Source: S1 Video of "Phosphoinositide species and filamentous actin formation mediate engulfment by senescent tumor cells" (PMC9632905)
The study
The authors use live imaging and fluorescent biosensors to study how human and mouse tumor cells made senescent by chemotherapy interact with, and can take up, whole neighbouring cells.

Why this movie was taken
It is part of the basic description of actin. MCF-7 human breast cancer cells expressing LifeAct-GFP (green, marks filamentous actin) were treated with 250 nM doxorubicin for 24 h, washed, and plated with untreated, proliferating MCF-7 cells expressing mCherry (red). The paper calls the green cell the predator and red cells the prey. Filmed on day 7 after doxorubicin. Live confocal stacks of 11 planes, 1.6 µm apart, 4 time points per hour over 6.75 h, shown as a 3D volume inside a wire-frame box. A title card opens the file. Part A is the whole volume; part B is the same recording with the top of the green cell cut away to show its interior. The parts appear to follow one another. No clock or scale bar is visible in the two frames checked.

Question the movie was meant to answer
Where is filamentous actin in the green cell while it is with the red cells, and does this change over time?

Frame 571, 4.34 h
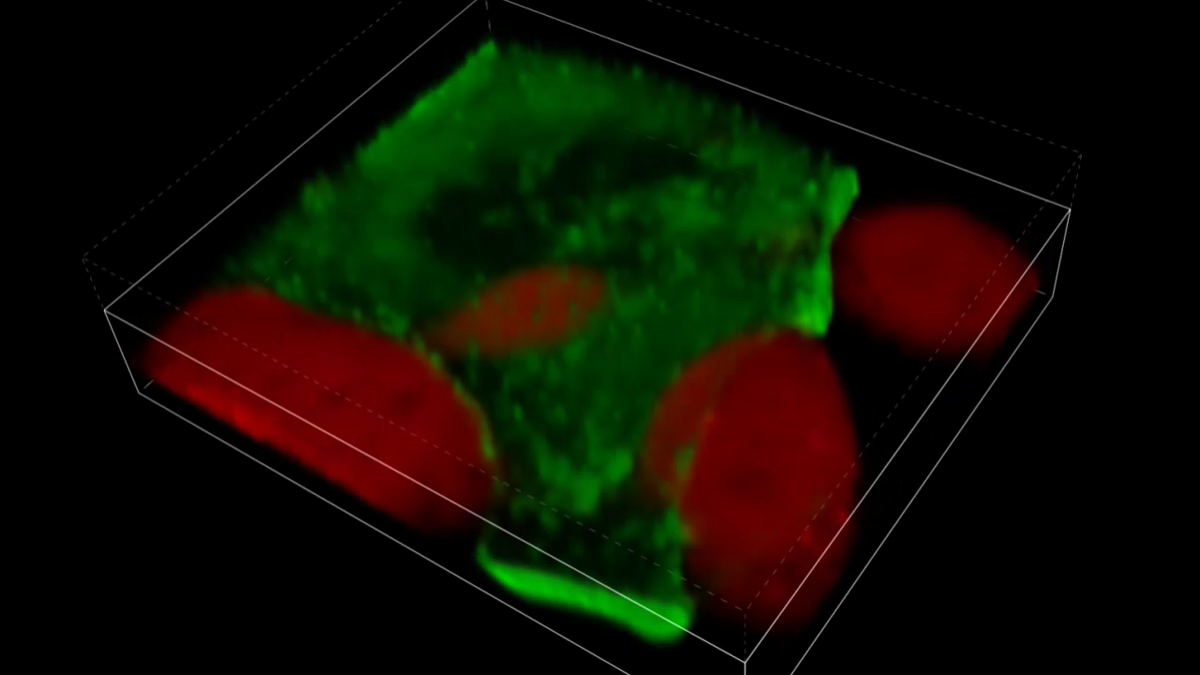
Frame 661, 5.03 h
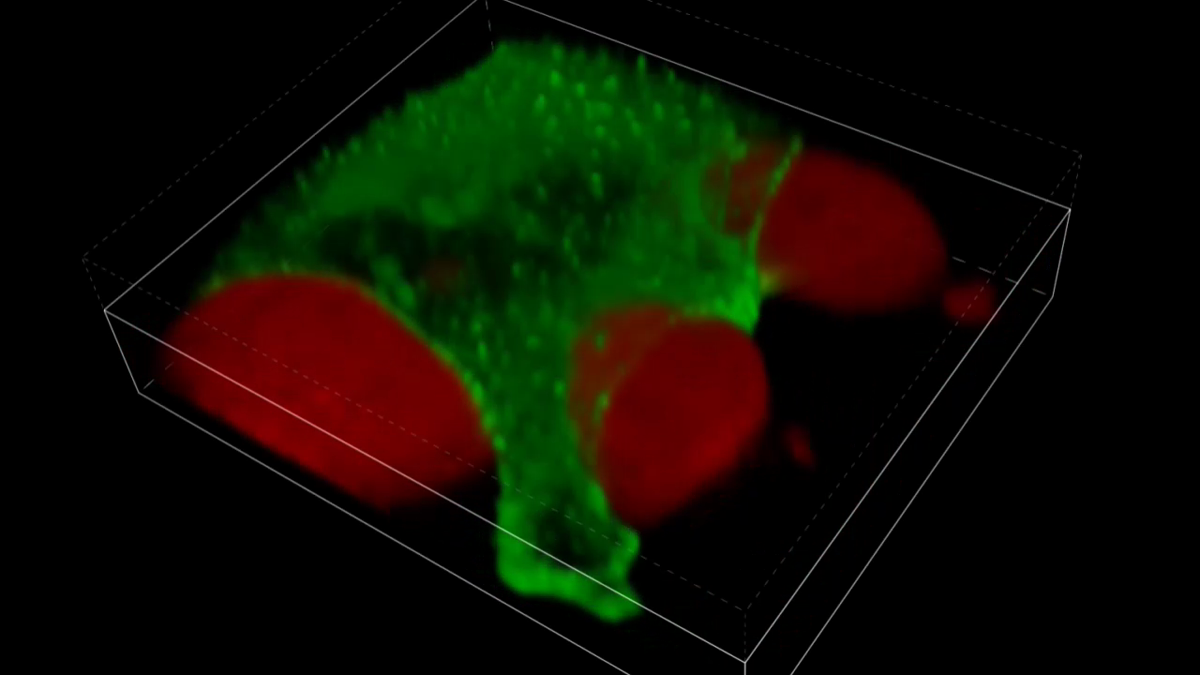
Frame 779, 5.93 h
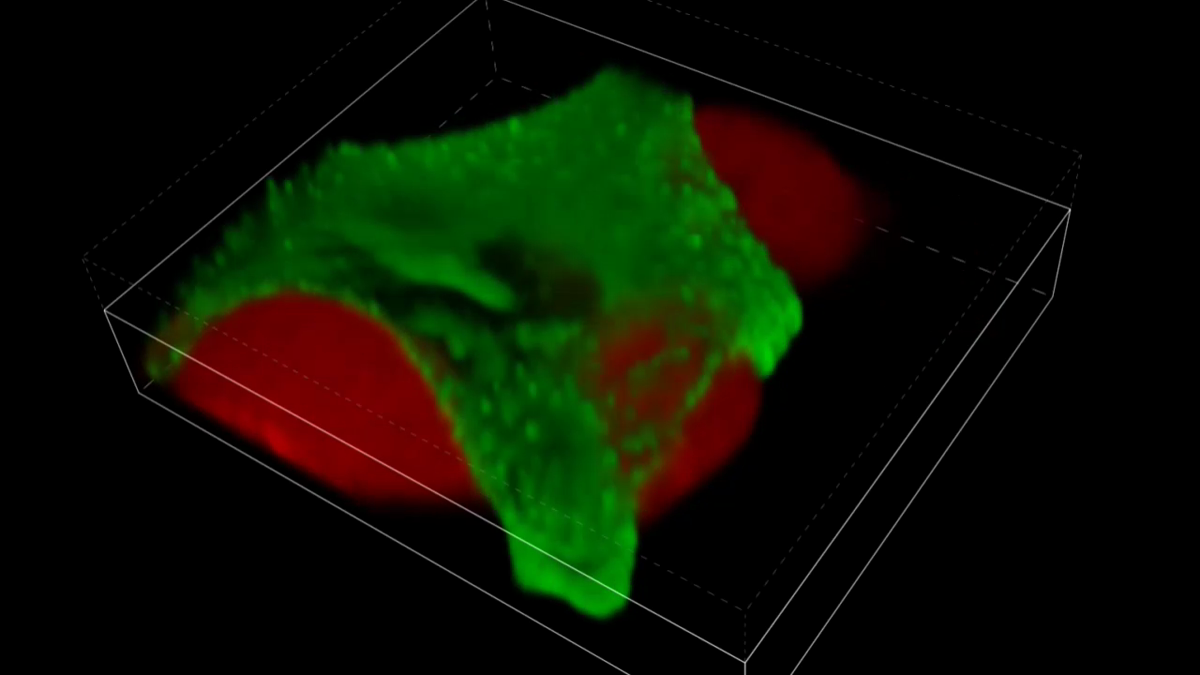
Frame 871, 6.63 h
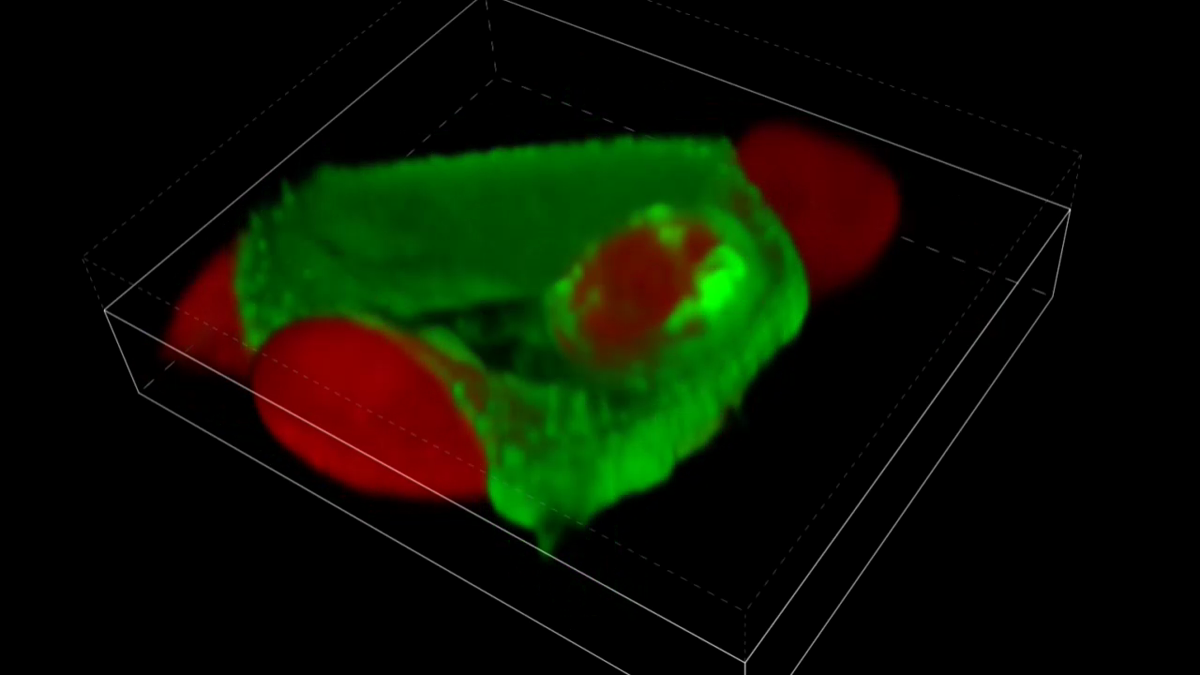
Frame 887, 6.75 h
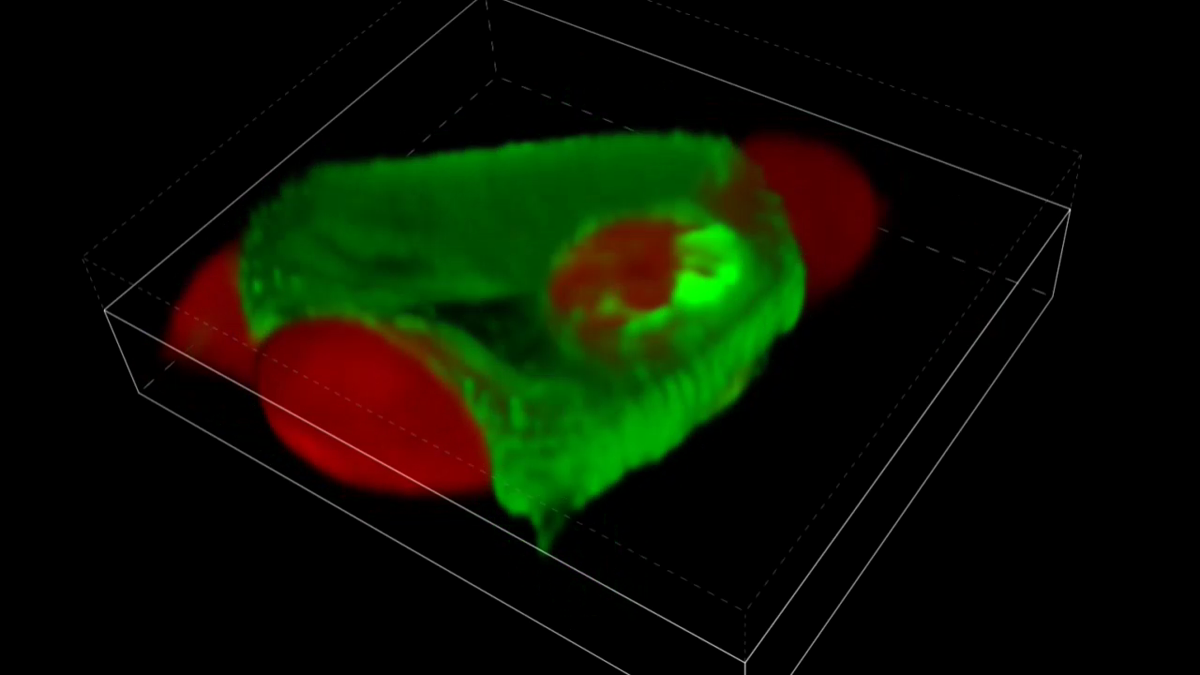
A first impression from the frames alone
LifeAct builds up one-sidedly on the covered neighbour and is still growing after outside coverage looks complete. Seen in frames: a LifeAct arc crosses the oval at 6.17 h while part of the neighbour is still exposed outside. It becomes bright patches at 6.36 h and a compact patch at 6.55 h. By 6.75 h it is a thick cap with a small slot, among the brightest actin in the recording, while the opposite side stays thin. The uncut view also brightens at this site. Established: in phagocytosis, actin is usually lost once the vacuole closes. Inference: actin here may be sealing a cup that is still open, squeezing the cargo, or being recruited again to a closed vacuole. The early arc could instead be cortex grazed by the cut plane.

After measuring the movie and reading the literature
One-sided actin cap on a covered neighbour cell
In one filmed chemotherapy-treated breast cancer cell, a bright, lopsided clump of the covering cell's own actin appears on one flank of a neighbour as that neighbour disappears from outside view, and is still there when the recording ends; whether the neighbour is really sealed inside was not tested.

The deciding tests could not be run: there are no raw sections, membrane marker, outside dye or later frames. The one repeat test that could be run went against a general cap: 0 of 2 measurable LifeAct movies show it (S4 1.05-1.16; S5 1.04-1.23). Those rims are near the display ceiling and are single time points, so this is weak negative evidence. All claims below concern one event in one cell.

A doxorubicin-senescent MCF-7 cell, with its own actin labelled, climbs over a red neighbour. With the top cut away, the last volumes show a bright green mass on one flank of the red oval. Nothing as bright is at that place earlier, and by frame 845 it reaches the display ceiling. In the cut view it is brighter than green elsewhere, and about 1.7 to 3.8 times brighter than the opposite rim across three measurements in four volumes. In the uncut view the mean at the site rises from 75 to 119 while the area beside it stays at 72-87. This argues against a pure cut-plane effect. But the uncut maximum hardly changes (129-159) and stays below the brightest edge.

Three parts of the claim weaken. The clock: the reader's hours divide the whole file by 6.75 h, though each part spans the full recording, so the event lasts about 75 minutes. "Still growing": blob area rises overall with a dip (2986, 2467, 3403, 4527 px), but the signal is clipped, the dome moves through a fixed cut, the uncut mean is flat from frame 395, and the side ratio shows no consistent trend. "Coverage complete": the exposed red patch is below threshold by frame 395, yet traces remain at the rim by eye. Disappearance from one viewpoint is not closure, and the underside is hidden.

The likeliest reading is ordinary: uneven engulfment actin in late overtopping (about 0.55). An obliquely cut shoulder or fold is the main rival (0.28). Actin on a sealed vacuole is possible (0.12). Cause and mechanism are untested.

The paper reports actin around prey through every stage, its rise through engulfment, and repeated concentration and dissipation after apparent internalization. Its Fig 1A calls this recording partial overtopping and prints only the uncut view; S1 Fig shows similar rims in fixed 4226 cells. In macrophages, rim actin, target-squeezing teeth and brief actin on finished phagosomes are known, as are 90-minute cuffs at unsealed cups. What is left as new is the lopsided shape, seen in one cell.

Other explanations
1. Rendering and geometry: a fixed cut through the thick upper shoulder of a rising dome, or the fold between the prey and the farther neighbour, looks like a cap. Probability about 0.28 as main cause. For: the exposed red area changes with the dome, 1.6 um planes, clipped display, uncut maximum almost unchanged. Against: the uncut mean rises 75 to 119 with less change beside it, and in the cut view the cap is brighter than any other edge at 845-889. It very likely contributes to the apparent growth. Raw sections, the deciding test, are unavailable.
2. Actin recruited to, or squeezing, an already closed vacuole. Probability about 0.12. For: the paper says actin concentrates and dissipates repeatedly around prey after apparent internalization; S2 shows uneven clumps; macrophages show brief F-actin accumulation on a finished phagosome. Against: onset precedes visual coverage and traces of red remain at the rim. No closure marker.
3. A partner of the prey's own actin, as in entosis. Probability about 0.05. The prey carries mCherry and not LifeAct, so the signal is predator actin; a prey rear cup would be invisible.
4. Bleaching, gain change or splice: disfavoured; beside-site intensity is 72-87 and median cell green 80-86 in the late volumes.

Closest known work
Nearest: PMC9632905 (source; opened): same cells and probe; actin round the prey rises through engulfment and persists. Left as new: only the one-sided shape in one cell.
PMC8585483 (opened at passages): LifeAct macrophages; actin about 5-fold higher near the cup front than base, discrete teeth constricting the target, myosin-II in closure, brief F-actin accumulation on an internalized particle. Differs: macrophage, bead target, minutes.
PMC5897098 (opened at passages): unsealed phagosomes on fungal hyphae keep an actin cuff at the neck at least 90 min, base nearly devoid. Same: long-lived local actin at an open cup. Differs: a cuff, a fungal target.
PMC4091095 (opened at passages): polarized actin cup in entosis. Differs: it belongs to the invading inner cell.

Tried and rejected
Automatic oval masks were truncated by the window and broke at 801-815 (ratio 984 there is meaningless). The radial edge finder failed at 831 (ratio 1.07), at S5 in a check (wrong centre; redone) and at S5 frame 401 (1.38); not used. S2 was not quantified (several cargoes). Volume and closure cannot be recovered from one camera angle. Searches for a closed-phagosome actin-flash paper did not return it, so absence in print is not shown. Changed on re-check: the claim that the cap outlasts coverage by about 45 minutes was dropped, because traces of red or olive remain at the rim. The tool budget was spent, so no further test could be run.

